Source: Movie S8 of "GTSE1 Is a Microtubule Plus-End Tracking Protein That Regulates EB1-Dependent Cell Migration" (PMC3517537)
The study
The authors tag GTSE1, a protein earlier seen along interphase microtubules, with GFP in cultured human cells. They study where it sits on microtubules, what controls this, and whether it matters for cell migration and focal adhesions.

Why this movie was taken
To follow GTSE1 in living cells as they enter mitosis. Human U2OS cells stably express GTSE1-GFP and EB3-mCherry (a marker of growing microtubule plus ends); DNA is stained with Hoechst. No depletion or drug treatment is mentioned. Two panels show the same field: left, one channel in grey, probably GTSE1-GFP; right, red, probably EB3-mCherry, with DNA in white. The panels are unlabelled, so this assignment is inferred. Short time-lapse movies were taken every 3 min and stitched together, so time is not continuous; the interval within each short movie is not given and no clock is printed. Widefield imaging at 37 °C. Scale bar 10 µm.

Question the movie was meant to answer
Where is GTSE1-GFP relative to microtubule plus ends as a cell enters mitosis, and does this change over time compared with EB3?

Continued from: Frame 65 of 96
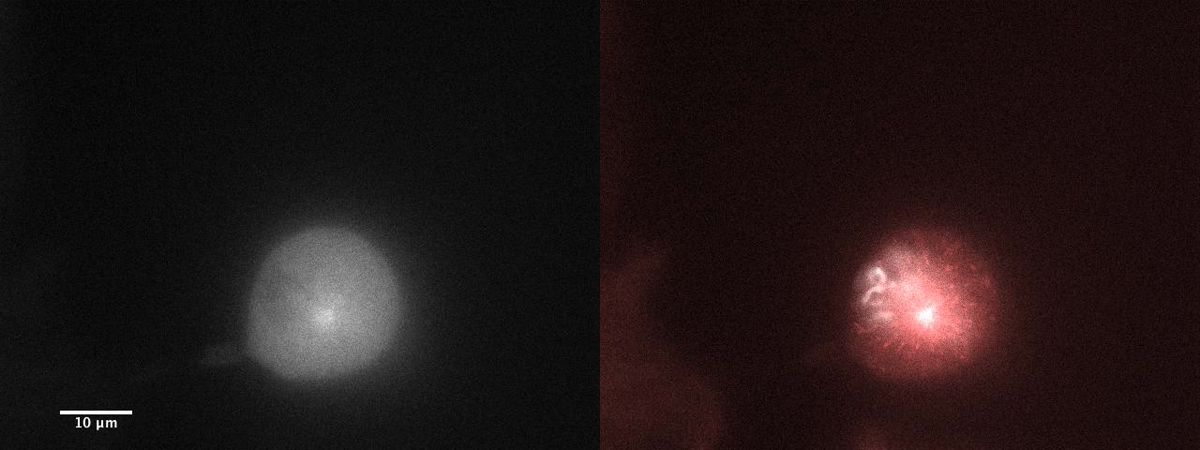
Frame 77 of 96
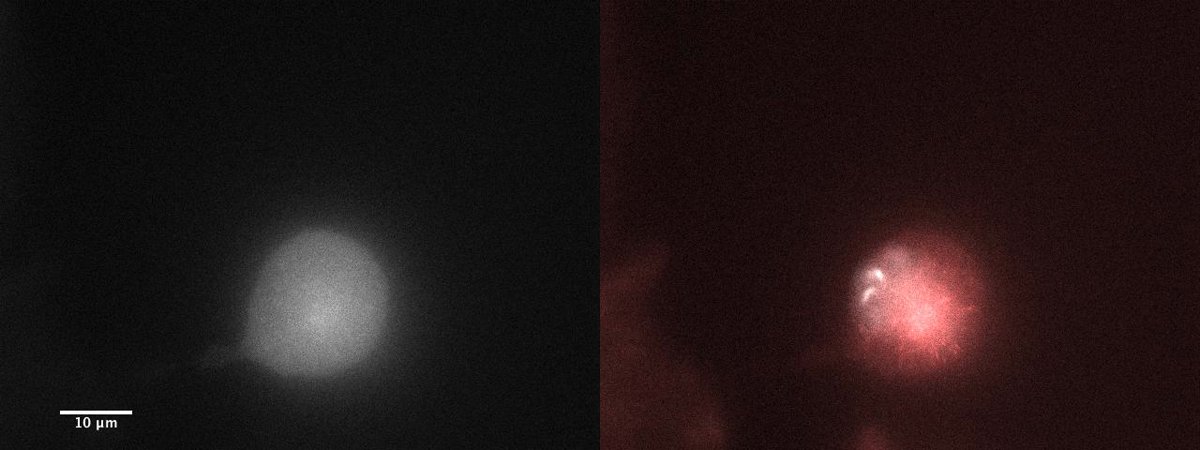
The cell keeps tightening after its main rounding step, and its nuclear barrier has probably gone. The whole cell drifts about 1 µm toward the bulge, carrying the chromosomes and the aster, while neighbouring cells stay still. The far edge travels further than the near one, so the cell also narrows by nearly 1 µm. The lower corner stays pointed toward the bulge, so a tensed retraction fibre is probably hauling the loosened cell toward its last anchorage.

GTSE1's faint nuclear shadow blends into nearly even signal, supporting envelope breakdown, although blur from the thick cell could do the same. The chromosomes at the cell edge shift from a looped thread to two short rods, perhaps as microtubules begin to reach them or because they tilt out of focus.

EB3 comets keep changing, but late on the clearest lie in short arms around the aster and fewer reach the far cortex. Shorter mitotic microtubules are possible. However, the aster core dims in both EB3 and GTSE1, so focal drift is likely too, and GTSE1's weaker spot need not mean release. GTSE1 still shows no comet-like streaks.

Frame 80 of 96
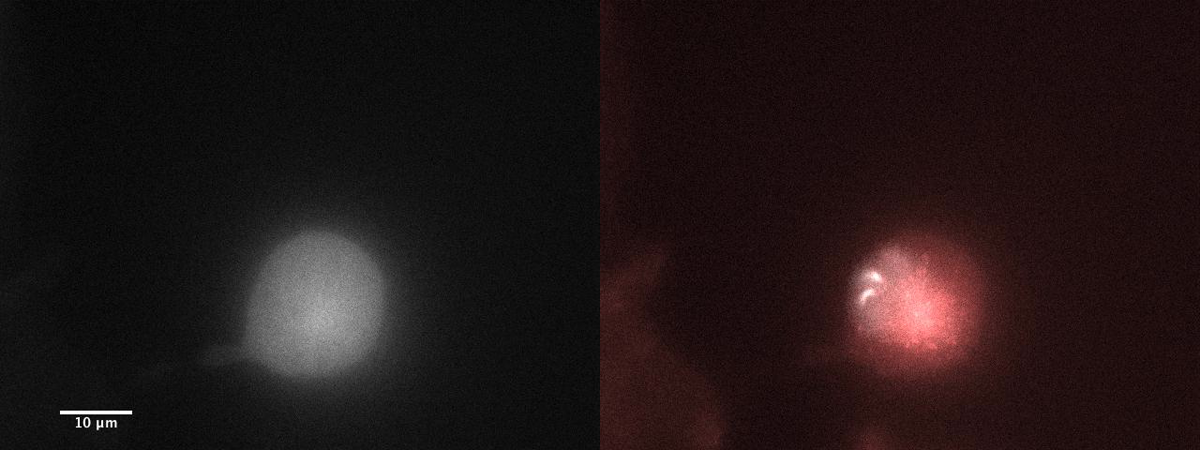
The growing microtubules around the single resolved aster keep turning over in the rounded cell, with no sign of a change in mitotic stage. An EB3 comet on the side away from the chromosomes seems to advance outward by roughly half a micrometre and then disappears, along with several comets pointing toward the lower cortex. Each may have stopped growing and lost EB3, or left the focal plane. By the end, short EB3 arms surround the aster core, some angled toward the upper part of the chromosome mass, and few comets are distinct near the cortex. That is compatible with shorter mitotic microtubules, but defocus in this thick cell remains an alternative.

GTSE1 stays diffuse with only a slight central brightening and forms none of these arms, so its low binding persists. It shows no clear nuclear shadow either, still consistent with envelope breakdown. The two chromosome rods hold their place at the cell edge, giving no evidence yet of spindle capture or congression.

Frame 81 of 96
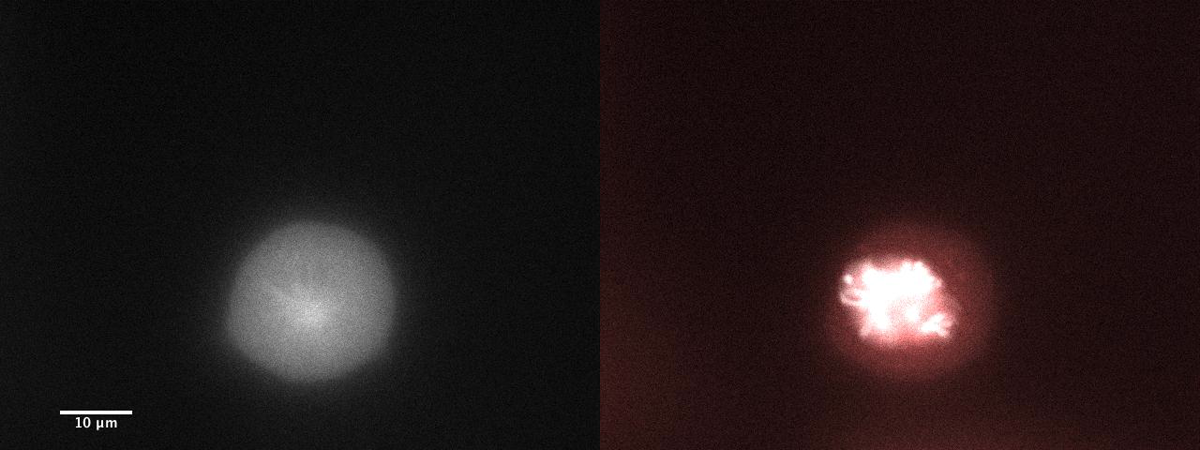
The cell has entered prometaphase, and its chromosomes now lie in the same space as the microtubules. Strongly condensed chromosomes form an irregular horseshoe around the GTSE1-rich centre, with arms projecting outward. Chromatin once confined beside the aster now surrounds it, so the nuclear envelope has very probably broken down and microtubules are probably capturing and moving chromosomes. This all comes in one step, probably across another unfilmed gap. The cell's wider, rounder outline and the sharper, brighter chromosomes also suggest a new focal plane.

GTSE1 now forms a stronger central spot with faint straight rays reaching among the chromosomes, while most remains diffuse. The clearest ray extends some 7 µm from the spot, much longer than an EB3 comet, and is brighter than chromosome-free cytoplasm at the same distance, so gaps between GTSE1-excluding chromosomes cannot explain it alone. GTSE1 is therefore probably binding along spindle microtubules; other work finds it throughout the mitotic spindle, recruited there through clathrin [PMC7875487]. Its "low binding" is better described as loss from plus ends. Saturated DNA signal hides EB3 at the centre, so the two cannot be compared there, and a second pole is not resolved.

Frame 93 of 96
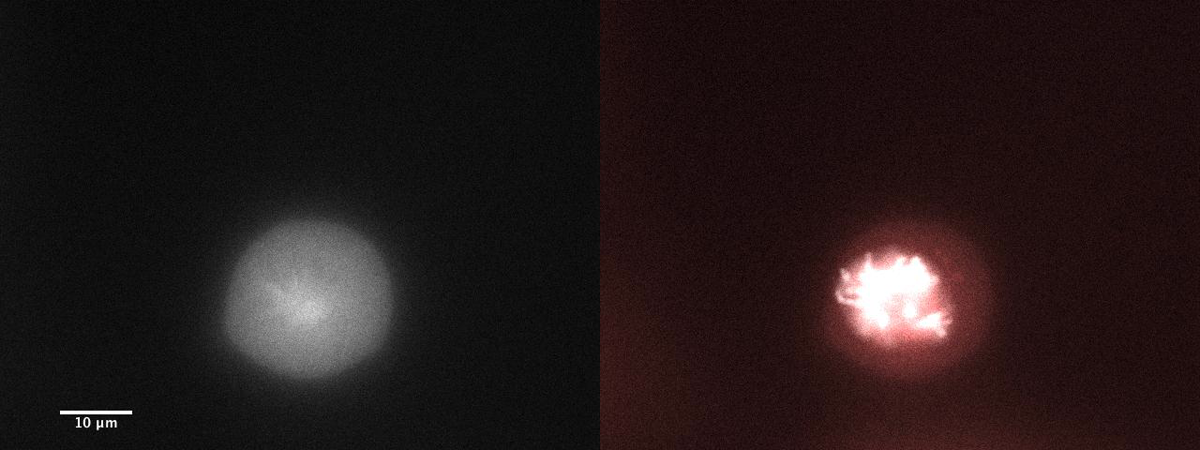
The prometaphase cell is still moving its chromosomes individually, with no net alignment yet. At the outer side of the horseshoe, a compact dot gives way to hooked, outward-pointing arms over successive views, and another arm comes to project beside it. Microtubule pulling at kinetochores, or chromokinesins pushing on the arms, could swing them this way, though simple tilting into focus would look similar. The forked cluster on the opposite side barely changes. The whole mass shifts by about 0.6 µm together with the cell outline, so that part is not congression.

GTSE1 keeps its central spot and faint straight rays, most persistently one toward the arms that moved, which holds nearly the same angle throughout. A growing end would have moved on, so this favours binding along a lasting spindle microtubule bundle. The ray also stays brighter than open cytoplasm at the same distance, so chromosome exclusion may shape the fainter rays but does not account for this one. GTSE1 forms no comets in the cytoplasm, but EB3 comets are hardly resolved there either, so this stretch tests plus-end loss only weakly. No second pole is resolved.

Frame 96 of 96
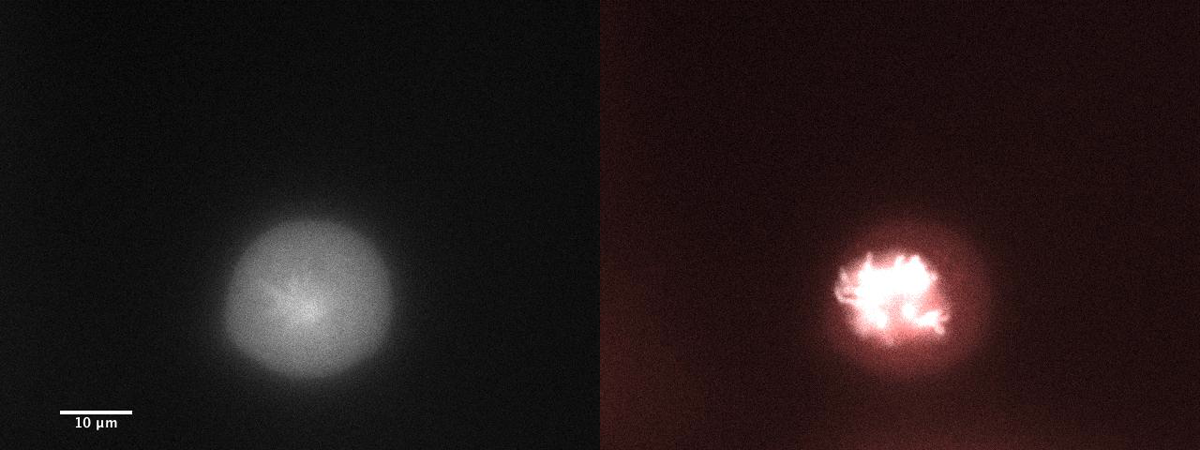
The cell ends the movie still in prometaphase, with its chromosomes unaligned and essentially holding position. The looped and hooked arms on the outer side of the horseshoe, which had just swung outward, now keep their shape, as does the forked cluster opposite; small changes in the loop are no larger than the flicker between views. Balanced microtubule forces could hold them, but the recording is probably just too brief for congression.

GTSE1 keeps its central spot and the straight ray toward the outer arms, favouring binding to a lasting spindle microtubule bundle. Most GTSE1 remains diffuse.

Over the whole movie, GTSE1 leaves growing ends before envelope breakdown while EB3 stays on them: about half of its comet signal goes in the first step and most of the rest by the time the chromatin has condensed into threads. It then appears along probable spindle microtubules. Mitotic phosphorylation is a plausible cause that this movie does not test. EB3 is too obscured here to show whether plus-end loss persists in prometaphase.

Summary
Microtubules grow from the centrosome, and EB3 marks their growing ends. The movie shows step changes at frames 17, 33, 49, 65 and 81, every 16 frames. If these are six recordings started 3 min apart, it spans roughly 15 min, an inference since no clock is shown.

In frames 1–16 (about 0 min), the spread cell is in G2 or very early prophase, and GTSE1 forms streaks and aster arms that lie on those of EB3. From frame 17 (about 3 min), GTSE1 at growing ends falls to about half while EB3 comets keep their strength. By frame 33 (about 6 min) the chromatin has condensed into threads, the EB3 aster looks larger, and GTSE1 at growing ends drops to roughly a quarter of its starting level. By frame 49 (about 9 min) the chromatin is clumped, the footprint has shrunk by about 40%, and the nucleus and centrosome have moved with the retracting body; a corner recoils near frame 63. From frame 65 (about 12 min) the cell is nearly spherical, still tethered at one corner, and its nuclear envelope is probably breaking down. From frame 81 (about 15 min) it is in prometaphase with unaligned chromosomes, and GTSE1 forms faint rays among them.

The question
The movie answers this for mitotic entry up to late prophase. In frames 1–16, GTSE1 coincides with EB3 comets in every view, and the match disappears if one panel is displaced, so it is at growing ends. GTSE1 then leaves in at least two steps: partly between frames 16 and 17, with weak GTSE1 arms still matching EB3 arms through frame 32, and further between frames 32 and 33. EB3 comets keep their strength and become more numerous, so neither defocus nor fewer growing ends explains this. Bulk GTSE1 stays level, which argues against bleaching or degradation. Neighbouring cells still carry GTSE1 on comets in frames 33–64 despite containing much less of it. The loss therefore begins before envelope breakdown. It is less certain in frames 65–80, where rounding blurs both signals. In frames 81–96, EB3 comets are barely resolved, so prometaphase is not tested. Cause and generality remain open, and the small trace left on comets in prophase could be residual binding or leakage between channels; this is one cell with inferred panel identities.

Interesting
1. GTSE1 release starts before clear chromatin condensation (frames 17–32) and deepens with it (frame 33). A slight decline, about a fifth, may already occur within frames 1–16. This graded loss could report rising mitotic kinase activity. I am fairly confident of the order, not of the cause. Continuous imaging with a kinase activity reporter, acute Cdk1 inhibition and non-phosphorylatable GTSE1 would test this.

2. GTSE1 keeps a central spot after leaving comets and shows straight rays in prometaphase (frames 81–96). The clearest ray keeps its angle and is brighter than chromosome-free cytoplasm at the same distance, so gaps between chromosomes do not account for it. Other work finds GTSE1 throughout the mitotic spindle, recruited through clathrin [PMC7875487]. Plus-end and spindle binding may thus be regulated separately. Confidence is moderate for the spot and the main ray, low for the fainter rays. Confocal stacks with tubulin and centrosome markers, plus brief depolymerisation and loss of clathrin binding, would test this.

3. Only one aster is resolved through envelope breakdown, and it comes to lie at the nucleus's edge. Centrosomes can separate in prophase or only in prometaphase [PMC7262599], or a second pole may lie out of focus. Confidence is low. Three-dimensional imaging of labelled centrosomes, with dynein or Eg5 inhibition, would distinguish these and test what drives the movement.

